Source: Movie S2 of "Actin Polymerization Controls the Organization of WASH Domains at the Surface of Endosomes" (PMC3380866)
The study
WASH activates the Arp2/3 complex, and so branched actin assembly, at the surface of endosomes. The authors use drugs, siRNA and quantitative imaging in cultured mouse 3T3 cells to ask what role actin plays in the behaviour of WASH domains on endosomes.

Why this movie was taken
It is a photobleaching (FRAP) experiment in 3T3 cells stably expressing GFP-WASH (green) and loaded with fluorescent Alexa647-transferrin (red, marks sorting and recycling endosomes; not bleached). All cells had nocodazole, which depolymerizes microtubules and scatters endosomes. Left image: nocodazole only (control). Middle image: nocodazole plus latrunculin A (LatA), which sequesters actin monomers and prevents polymerization. Right: a graph of normalized GFP-WASH intensity against time, drawn as the movie plays (blue, control; red, LatA). Spinning disk confocal, single plane. The methods give a 50 ms bleach with a 491 nm laser, then 1 frame/s for 1 min and 0.5 frame/s for 2 min; about 6 frames precede the bleach. Playback 20 frames/s. No scale bar is visible in the frames seen.

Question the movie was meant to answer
How does the GFP-WASH signal on an endosome behave after bleaching, with and without LatA?

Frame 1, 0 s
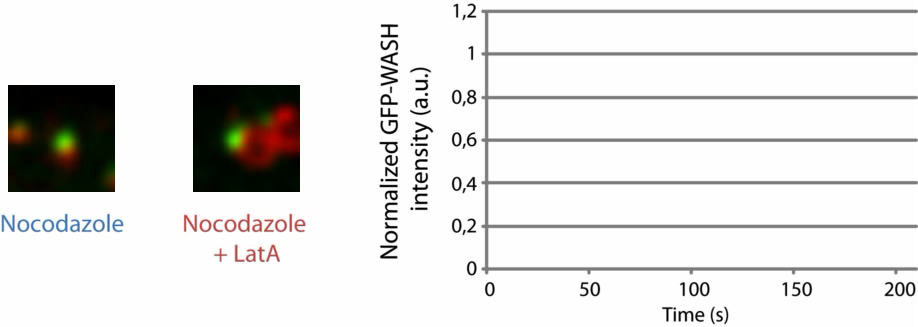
Endosomes sort cargo such as transferrin, which stays bound to its receptor in the membrane and is carried back to the cell surface. WASH, working in a multiprotein complex, sits in discrete domains on the endosome's cytosolic face and switches on Arp2/3 to build branched actin. In other work this actin has been linked to cargo sorting and to the scission of transport carriers. Nocodazole has removed the microtubule tracks here, which should limit long-range movement and let one endosome be followed.

Both endosomes are still unbleached, and the intensity plot is empty. In the control, GFP-WASH forms one compact domain against a small transferrin-positive endosome. With LatA, transferrin outlines a ring, as expected for receptor-bound cargo in the membrane around a lumen, and WASH caps one side of it; a fainter WASH patch lies near the junction with adjoining transferrin-loaded compartments. WASH therefore remains concentrated in a domain despite blocked actin polymerization. The larger, clustered endosome may reflect LatA, but one example cannot show that.

Bleaching will ask whether this steady-looking domain exchanges its WASH. Recovery would mean unbleached molecules arrive from cytosol or neighbouring membrane; no recovery would mean WASH is held stably. Comparing the two conditions tests whether that turnover needs actin dynamics.

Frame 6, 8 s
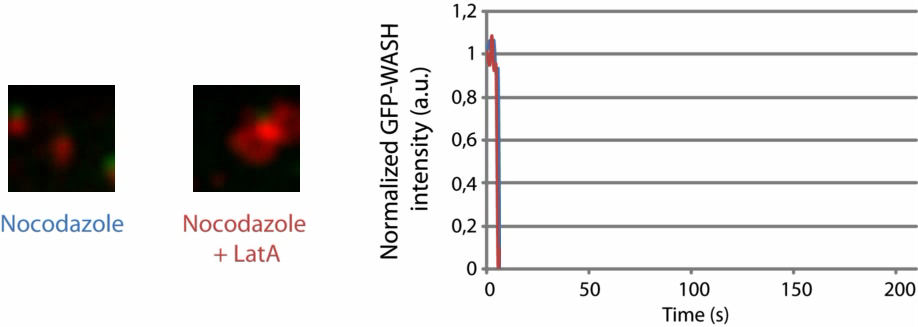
The laser has now destroyed the GFP fluorescence of the WASH domain on both endosomes. The WASH molecules themselves probably remain in place, bound to the membrane but dark. Until the bleach, each domain kept its position on its endosome, with intensity staying within about 10% of its starting value in both conditions. Over these few seconds the amount of WASH per domain was thus roughly steady, with or without actin polymerization, although a steady level cannot reveal whether molecules were being exchanged.

Both curves then fall to zero, probably the level set by normalization. Transferrin still marks both endosomes, so the loss is not an endosome leaving the focal plane. WASH also stays fluorescent on neighbouring endosomes in the control and, faintly, near the junction with LatA, so the bleach was local. The transferrin-loaded compartments beside the LatA endosome shift and brighten at the junction, perhaps through crowding or a small focus change. From here, any returning signal must come from unbleached WASH.

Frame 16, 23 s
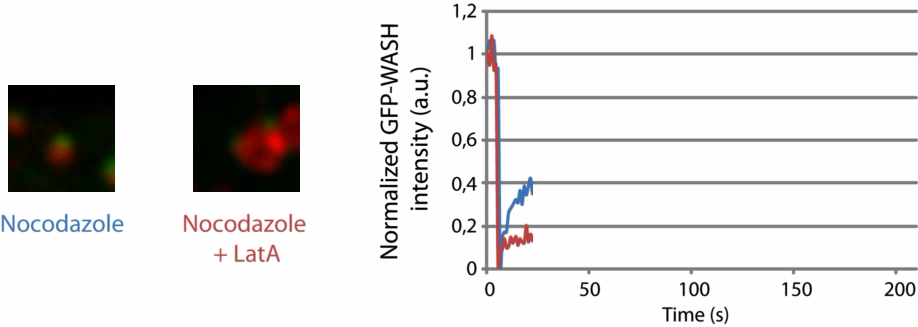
The control endosome is exchanging its WASH: fluorescent molecules are replacing bleached ones, and a domain reappears on the same side of the transferrin-positive compartment. Its signal climbs quickly to about 0.3 within roughly 10 s of the bleach, then more slowly to about 0.4. No neighbouring WASH-bearing endosome visibly merges with it, so the new molecules probably come from cytosol, although unbleached WASH elsewhere on the same membrane could contribute.

With LatA, the signal jumps to just over 0.1 and then barely rises. Both conditions share that first step, which may be diffusing cytosolic GFP-WASH or reversible GFP darkening rather than binding. The bleached cap shows only a faint rim; the brighter patch at the junction was there before and should not be read as recovery.

If bleached WASH must leave before new WASH binds, actin polymerization may promote its release. A smaller cytosolic pool or the larger endosome could also slow recovery.

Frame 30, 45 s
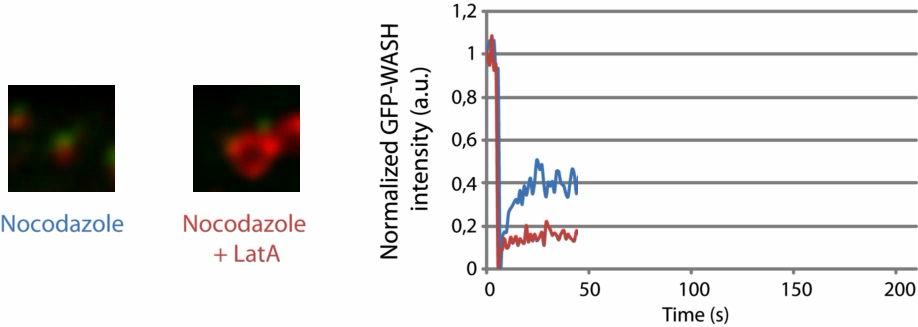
The control endosome changes shape while it exchanges WASH. A thin extension appears abruptly from the WASH domain, carrying WASH along it with transferrin at its flank, then fades over the following frames with no carrier seen leaving; a faint trace remains at 45 s. It is probably a short tubule or bud formed without microtubule tracks, though a vesicle docking alongside could look similar. The images trail the drawn curve, this one matching about 32 s, so the extension coincides with the fall from the 25 s peak near 0.5 to about 0.4. WASH spreading into it may therefore explain part of that dip. The curve then fluctuates around 0.4; the missing signal belongs to molecules that stay bound or turn over more slowly.

With LatA, the signal hovers around 0.15 with no clear climb. A smaller cytosolic pool or larger endosome that merely slowed refilling should still give a gradual rise, so this flatness favours WASH being held in place when actin cannot polymerize, though very slow exchange remains possible. The WASH patch near the junction persists without visibly spreading to the bleached cap, suggesting little lateral mixing if they share a membrane. The transferrin-positive ring changes outline repeatedly without WASH recovery.

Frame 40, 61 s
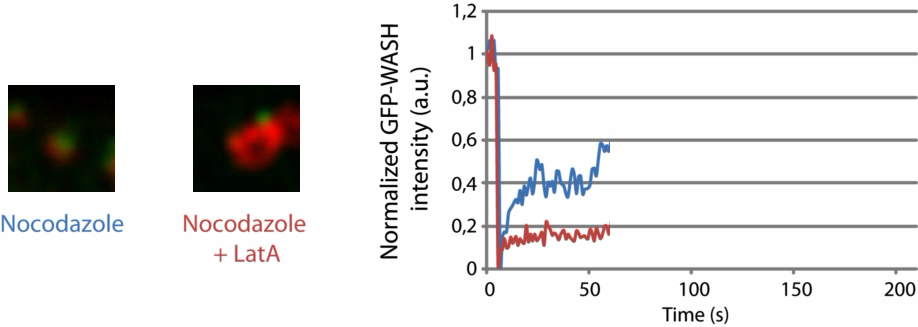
The control domain resumes gaining fluorescent WASH on the plot, so the earlier plateau was not the end of recovery. Its signal climbs from about 0.38 to nearly 0.6 between roughly 50 and 56 s and stays near 0.55, making the exchangeable share probably at least half. The endosome images have reached only about 43 s and still belong to the plateau: WASH is dim and rather broad, and transferrin has shifted partly to its flank, as if the endosome were turning. They cannot yet show what the membrane does during the climb. The step is abrupt for molecules binding one by one, so focal movement, delivery of a small WASH-bearing membrane or WASH gathering back into the spot could contribute.

With LatA, the bleached cap still does not refill: its signal stays around 0.15 to 0.2, within its own flicker, while the endosome keeps its ring of transferrin. The unbleached WASH patch near the junction brightens in the latest images, perhaps through focus or membrane movement, yet the cap gains nothing obvious. Bright WASH close by is thus not enough to renew the cap, which still fits WASH being held in place without actin polymerization.

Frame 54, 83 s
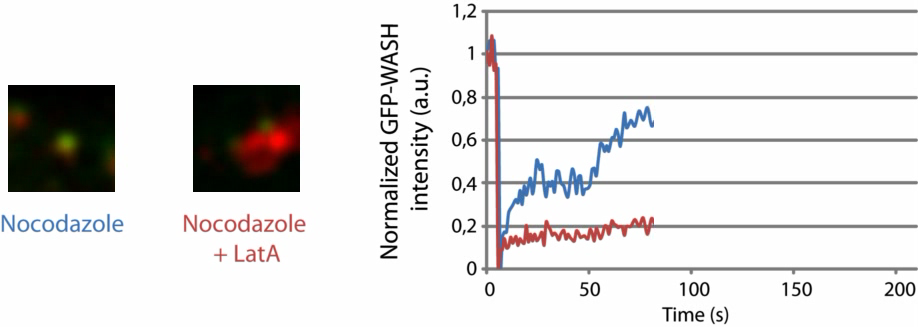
The control endosome keeps replacing bleached WASH, its plotted signal climbing from about 0.55 to 0.7-0.75 and flattening from roughly 70 s. The exchangeable share now looks closer to three quarters. The images, now at about 58 s, cover the earlier step near 50-56 s: WASH that was dim and broad tightens into a bright compact spot, with no visible fusion. A single membrane delivery is therefore less likely. Because WASH narrows as it brightens and overlaps transferrin more, gathering of the domain, rotation or a focus shift may add to true exchange.

With LatA, the signal creeps from about 0.15 earlier to just over 0.2, and only a faint WASH signal marks the bleached cap. That slight rise is close to the flicker, but it leaves room for very slow exchange rather than complete immobility. The junction patch dims again after 64 s, so its earlier brightening was probably movement or focus, not accumulation. Faint transferrin-positive spots flicker beside the cap without clear WASH; whether they budded from it or merely passed by is not resolved. General membrane motion thus continues where WASH renewal is severely reduced.

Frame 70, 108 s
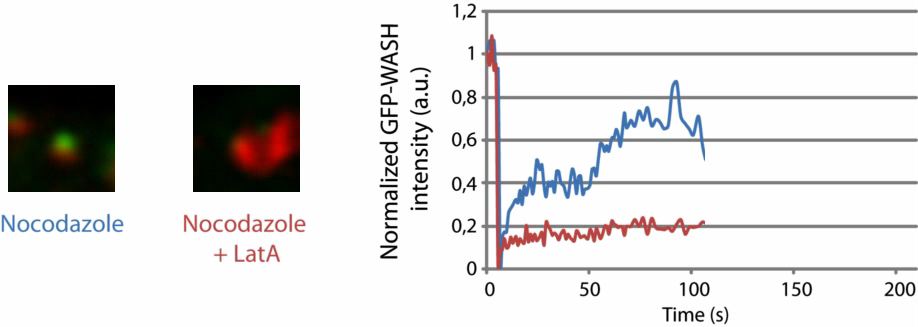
The control domain has stopped gaining WASH overall on the plot, as expected once bound and cytosolic molecules approach exchange balance. Its signal hovers around 0.65-0.7, jumps to nearly 0.9 for a few seconds near 92 s, and then falls to about 0.5. The images trail at about 80 s, before both swings, and show a compact WASH spot that has brightened further on one side of the transferrin, so they cannot show what caused the swings. Their speed alone makes mass binding or release less likely than rotation or movement through the focal plane. A three-quarters estimate is thus too precise; roughly half to three quarters is safer.

With LatA, the cap's signal stays near 0.2 with no further climb, which weakens the hint of slow exchange without removing it. Around 92-96 s in the movie the cap stands out as a small knob bearing faint WASH and transferrin, but WASH does not build up there. The transferrin-positive membrane looks cup-like by 108 s, while the junction patch brightens and fades again. Endosome shape therefore keeps fluctuating without renewing the cap's WASH, still consistent with actin polymerization being needed for exchange.

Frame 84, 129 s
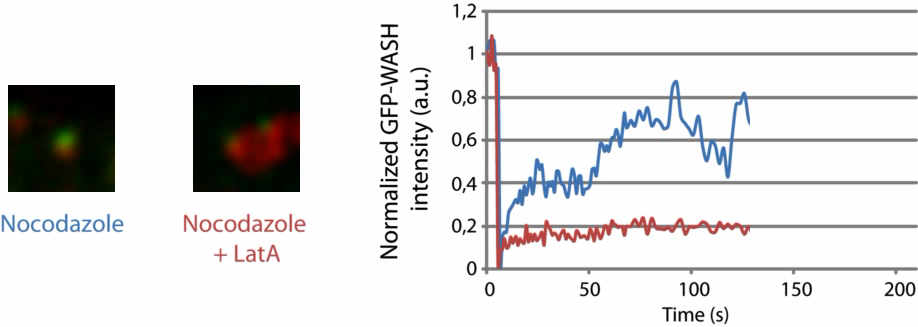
The control domain remains near exchange balance on the plot, with fluctuations around a recovered level rather than further net gain. Its WASH signal falls to about 0.43 near 118 s, rebounds to nearly 0.8 within several seconds and then slips to just under 0.7. Mass release and rebinding that fast would be out of step with the tens of seconds recovery took, so rotation or bobbing through the single focal plane is more likely. The images, now at about 109 s, have not reached that dip; they show a compact spot beginning to weaken after its bright phase, with transferrin spread along one side of it for a time, as expected if the endosome is turning or deforming.

With LatA, the bleached cap still holds near 0.2. Transferrin gathers into a bright spot on the cap side around 111 s and again at 121-126 s, then disperses, perhaps as membrane bulges or crowds together in the plane. Faint WASH then shows more clearly at the cap by 129 s, but the overlying transferrin has dimmed and the curve does not rise, so this is probably unmasking rather than recovery. The cap and junction patch stay separate, so WASH domains persist without actin polymerization even though the cap barely renews.

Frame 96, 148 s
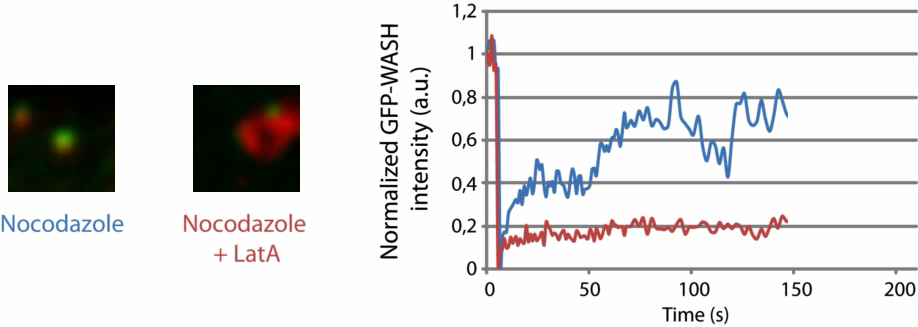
The control domain stays near exchange balance, its plotted WASH signal swinging between about 0.65 and 0.83 with no net gain. The images, now reaching about 134 s, include the earlier dip: near 117 s the WASH spot fades to roughly half of its earlier level and brightens again within about 4 s, always as one domain. Transferrin on the same endosome is also weaker around the dip, while WASH on the neighbouring endosome barely changes. That points to this endosome turning or partly leaving the plane rather than a focus change across the cell, and release and rebinding of so much WASH in seconds is unlikely. Transferrin does not recover as sharply as WASH, which favours turning. The exchangeable share may lie toward the upper end of my half-to-three-quarters range.

With LatA, the cap's signal dips to about 0.14 near 132 s and then reaches about 0.24 on the plot. The images have reached only the dip, when WASH at the cap is very faint, so they cannot tell whether the small later rise is new binding or movement. The transferrin-positive membrane deforms and then shows a clear ring around its lumen again, with the junction WASH patch still separate. Blocking actin polymerization leaves the endosome mobile and its WASH domains distinct, while renewal of the cap remains minimal.

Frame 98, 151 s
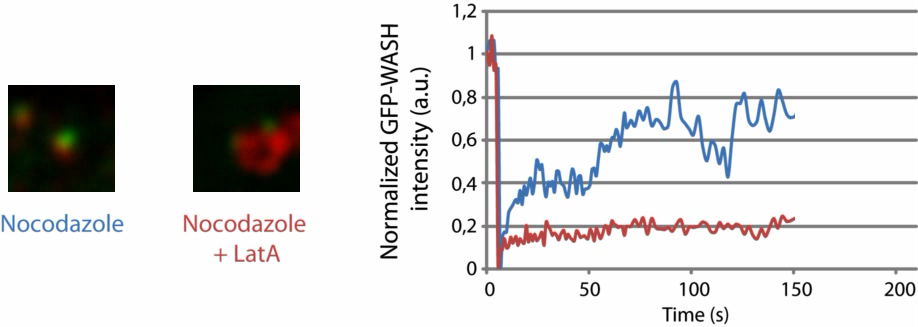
Neither endosome's WASH exchange visibly changed over these three seconds. The control curve stays near exchange balance at about 0.7. The WASH spot separates a little more clearly from the transferrin by 151 s while remaining bright, so the two markers probably occupy different parts of one small endosome that is turning slightly, rather than WASH detaching.

With LatA, the cap's curve remains at about 0.22-0.23, close to its earlier flicker; the images lag it and still belong to the weaker phase near 135 s. Its faint WASH rim shows best at 150 s, when the transferrin next to it dims, again suggesting unmasking rather than new binding. The lumen blurs at that moment and the junction brightens, then the ring reopens by 151 s, as expected if the vesicle tilts or shifts through the focal plane. The cap and junction patch keep their places on the membrane through this motion, so each WASH domain seems to move with its endosome rather than slide over it.

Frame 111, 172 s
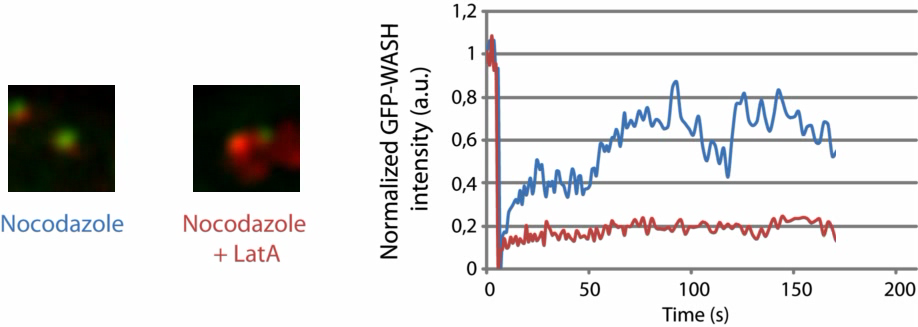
The control domain drifts down within its recovered range rather than gaining more WASH. Its plotted signal slips from about 0.7 to 0.6, briefly rebounds and ends near 0.53, while the spot stays compact. Transferrin beside it also looks weaker by 172 s and overlaps the WASH more, so the endosome is probably turning or leaving the focal plane. Bleaching by repeated imaging is an unlikely main cause, because WASH on the neighbouring endosome does not decline over the same period. The upper end of my half-to-three-quarters range is therefore not secure.

With LatA, the cap holds near 0.24 until about 160 s, its highest sustained level since the bleach, then flickers down to about 0.13. The small rise could be very slow exchange, and the fall comes as the membrane changes shape, so neither is firm evidence about binding. From 165 s in the movie transferrin concentrates in a bright spot beside the cap, as it did around 111-126 s, and by 172 s the ring is distorted. This may be a membrane bulge, a tubule seen end-on or an overlying vesicle, but it brings no lasting WASH. The junction patch remains distinct, so membrane remodelling or movement alone does not renew the cap.

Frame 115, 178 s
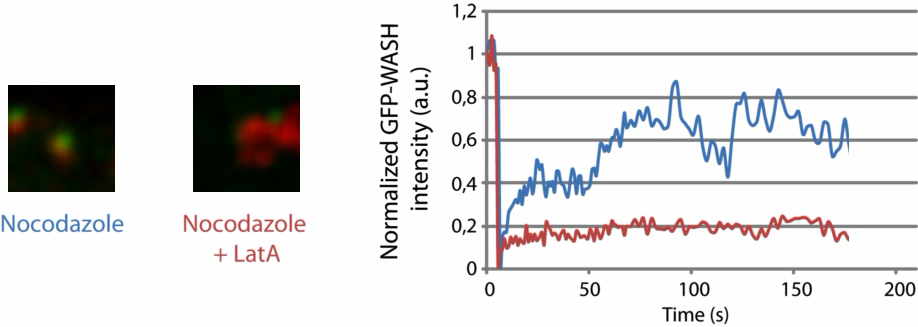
The control domain stays within its recovered range: its WASH signal rebounds from about 0.53 to 0.7 and falls back to roughly 0.55 within seconds. The spot remains compact while transferrin shows more clearly on one side again, so the weakening at 172 s was probably the endosome turning or shifting in focus, rather than losing cargo.

With LatA, the concentrated transferrin spreads back into a ring around a lumen by 175-176 s, with no carrier visibly leaving. That fits a passing bulge or a tilt better than a lasting tubule. By 178 s the endosome has shifted toward its neighbours and its outline is distorted, and the junction WASH patch moves with it, as expected if WASH is anchored to that membrane. The cap does not refill, staying near 0.13-0.17. Because the endosome is moving and deforming, this low level cannot by itself exclude the slight WASH build-up seen before 160 s; what is clear is that the cap stays far below the control.

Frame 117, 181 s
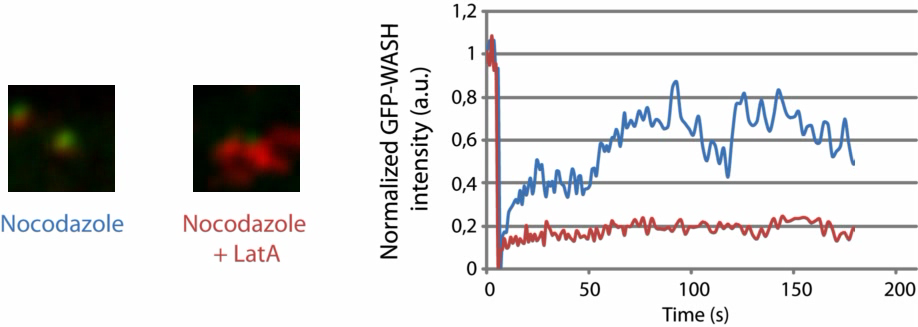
With LatA, the endosome and its neighbours move together, sweeping back across the field within about 2 s, so they are probably tethered or continuous. The shift at 178 s was therefore likely movement of the whole cluster rather than the endosome approaching its neighbours. With microtubules depolymerized and actin assembly blocked, this is probably passive drift or the cell shifting. The junction WASH patch keeps its place between the transferrin-loaded compartments, supporting anchorage to that membrane. The cap stays near 0.19, with no new WASH domain forming there.

The control signal falls from 0.7 to just under 0.5, yet its spot remains compact on the endosome, as in earlier excursions that fit focal movement.

Over three minutes, the control renewed roughly half or more of its WASH while keeping its domain. The LatA cap gained little beyond its initial jump. In these two endosomes, WASH exchange, but not domain persistence, thus appears to need actin polymerization, perhaps because branched actin growth helps release bound WASH.

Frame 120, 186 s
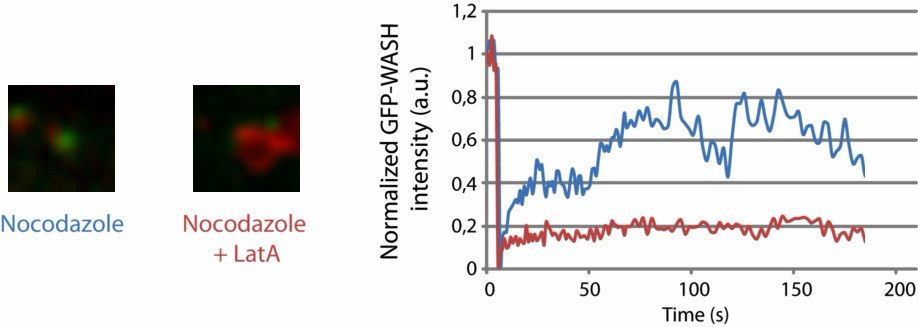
Neither endosome shows a new phase of WASH exchange. The LatA endosome keeps moving with its neighbours, and its transferrin gathers briefly on the side of the bleached cap at 183-184 s before a ring around the lumen is clear again at 186 s. The junction WASH patch rides along in the notch between the compartments, again as expected for a domain anchored to membrane. The cap stays dark, at about 0.13-0.19, although this movement makes single readings unreliable. A faint transferrin-positive spot appears apart from the cluster at 186 s, probably a separate vesicle entering the plane, since no carrier is seen detaching.

The control signal slips from about 0.5 to 0.43 while its WASH spot stays compact and the transferrin beside it dims. Its decline since about 143 s is more sustained than the earlier excursions. WASH on the neighbouring endosome has not fallen in the same way, so imaging bleaching is an unlikely main cause; this endosome turning or gradually leaving the plane fits better, although some net WASH loss cannot be excluded. Even so, the control remains roughly threefold above LatA.

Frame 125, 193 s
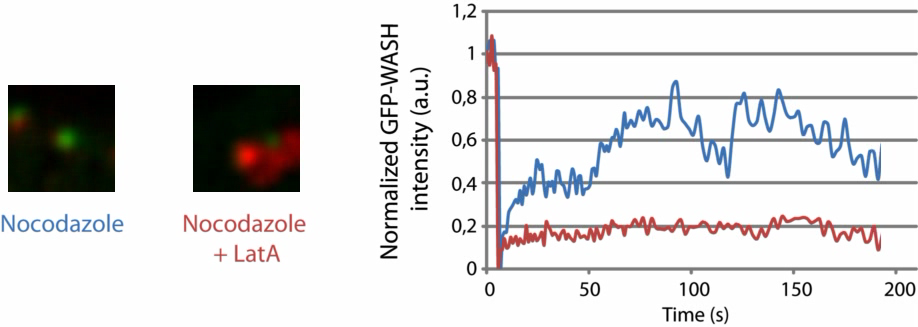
The LatA endosome gathers transferrin into a bright spot on the side of the bleached cap, building from 189 to 193 s as its ring becomes indistinct, much as it did around 165-172 s. Return to the same place suggests a recurring membrane bulge, although tilt or an attached vesicle could look the same. In other work, endosomes lacking branched actin form exaggerated tubules because microtubule motors keep pulling on the membrane [PMC8047104]; with microtubules depolymerized here that pull should be missing, so a long uncut tubule is less likely, and no tubule or carrier is resolved. The cap gains no WASH: its signal swings between about 0.09 and 0.19 as the cluster moves, while the junction patch stays in its notch.

The control WASH spot remains compact, its signal dipping from about 0.55 to 0.42 and rebounding to about 0.57 within a second or two. That rebound weakens the case for net WASH loss. Transferrin beside it is nearly gone by 193 s while the neighbouring endosome still shows some, so this endosome is probably turning or partly leaving the plane.

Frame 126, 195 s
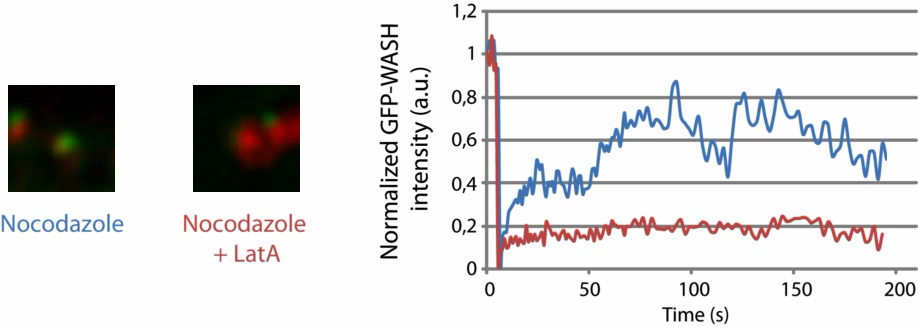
With LatA, the endosome loses its concentrated transferrin spot within about 2 s. Transferrin spreads back into a rounder outline, still brighter on the cap side, and no carrier is seen leaving. As at 175 s, this reversal fits a passing bulge or a tilt better than a lasting tubule. The junction WASH patch sharpens and brightens in its notch at the same moment, which is too fast and too closely tied to the membrane's shift to suggest new WASH binding; it has probably moved back into focus. The cap shows only a faint WASH fringe, and its signal returns from about 0.09 to 0.16, within its usual flicker, so it still has not refilled.

In the control, transferrin reappears beside the compact WASH spot while the signal eases from nearly 0.6 to about 0.5. The near loss of transferrin at 193 s was therefore temporary, as expected if the endosome is turning or bobbing through the plane rather than losing cargo.

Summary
Endosomes hold WASH in discrete domains, where it activates Arp2/3 to build branched actin. Before the bleach at about 6 s, both endosomes carry a bright WASH domain whose level is roughly steady for those few seconds. Afterwards the control endosome takes up unbleached WASH, probably from cytosol. Its plotted signal reaches about 0.4 by 25 s, pauses while the endosome briefly puts out a thin extension bearing WASH and transferrin, climbs to about 0.7 by 70 s, then varies between about 0.4 and 0.9. WASH gathers again into one compact spot, so the domain outlasts many of its molecules. The late decline, to about 0.5 at 195 s, probably reflects the endosome turning or leaving the plane: its transferrin weakens too, while WASH on its neighbour does not decline. Some WASH loss is possible. The images were taken at uneven intervals but the curve is drawn evenly, so mid-movie images trail it by up to about 30 s.

With LatA, the bleached cap jumps to just over 0.1, creeps to about 0.2-0.24 by 140-160 s and ends near 0.15. An unbleached WASH patch near the junction with neighbouring compartments persists, while the transferrin-positive membrane keeps deforming and shifting. Membrane motion thus continues while WASH renewal nearly stops.

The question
After bleaching, control GFP-WASH recovers substantially, roughly half to three quarters within about 70 s. With LatA it barely recovers beyond the first jump. The images at 108 s and 148 s in the movie show this best: they match about 80 s and 134 s on the curve, where the control is near 0.7 and the LatA cap near 0.2 or below. For these two endosomes the movie answers clearly. In a companion movie of a nocodazole-treated cell, several bleached regions also recovered to about half on average, so control recovery is not peculiar to one endosome. For the general effect of LatA and its mechanism this movie answers partly: there is one endosome per condition, they differ in size, and movement disturbs the curves. WASH exchange appears to need actin polymerization, but actin itself is not seen, nor is the step it promotes.

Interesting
1. The unbleached junction patch persists with LatA while the nearby cap stays dark. If LatA blocked only binding, that patch should fade as WASH left; its survival suggests blocked release and little lateral mixing. Moderate confidence, because focus varies and membrane continuity is unproven. Test: photoactivate WASH on one domain and follow its loss and spread, with and without LatA.

2. Control recovery pauses at about 25-50 s, and the pause begins as a thin extension appears from the WASH domain; recovery resumes as WASH tightens into a compact spot. WASH may have spread into a short tubule or bud and then regathered, although turning of the endosome or a passing vesicle could explain it. Low to moderate confidence. Test: volumetric FRAP on many endosomes with membrane and actin markers.

3. With LatA, transferrin repeatedly gathers on the cap side (in the movie at about 111-126, 165-172, 183 and 189-193 s), then spreads back with no carrier seen leaving. This could be a bulge that fails to detach, or just tilt; without microtubules to pull on it, a long tubule is less likely. Low confidence. Test: fast super-resolution or correlative electron microscopy, then LatA washout.

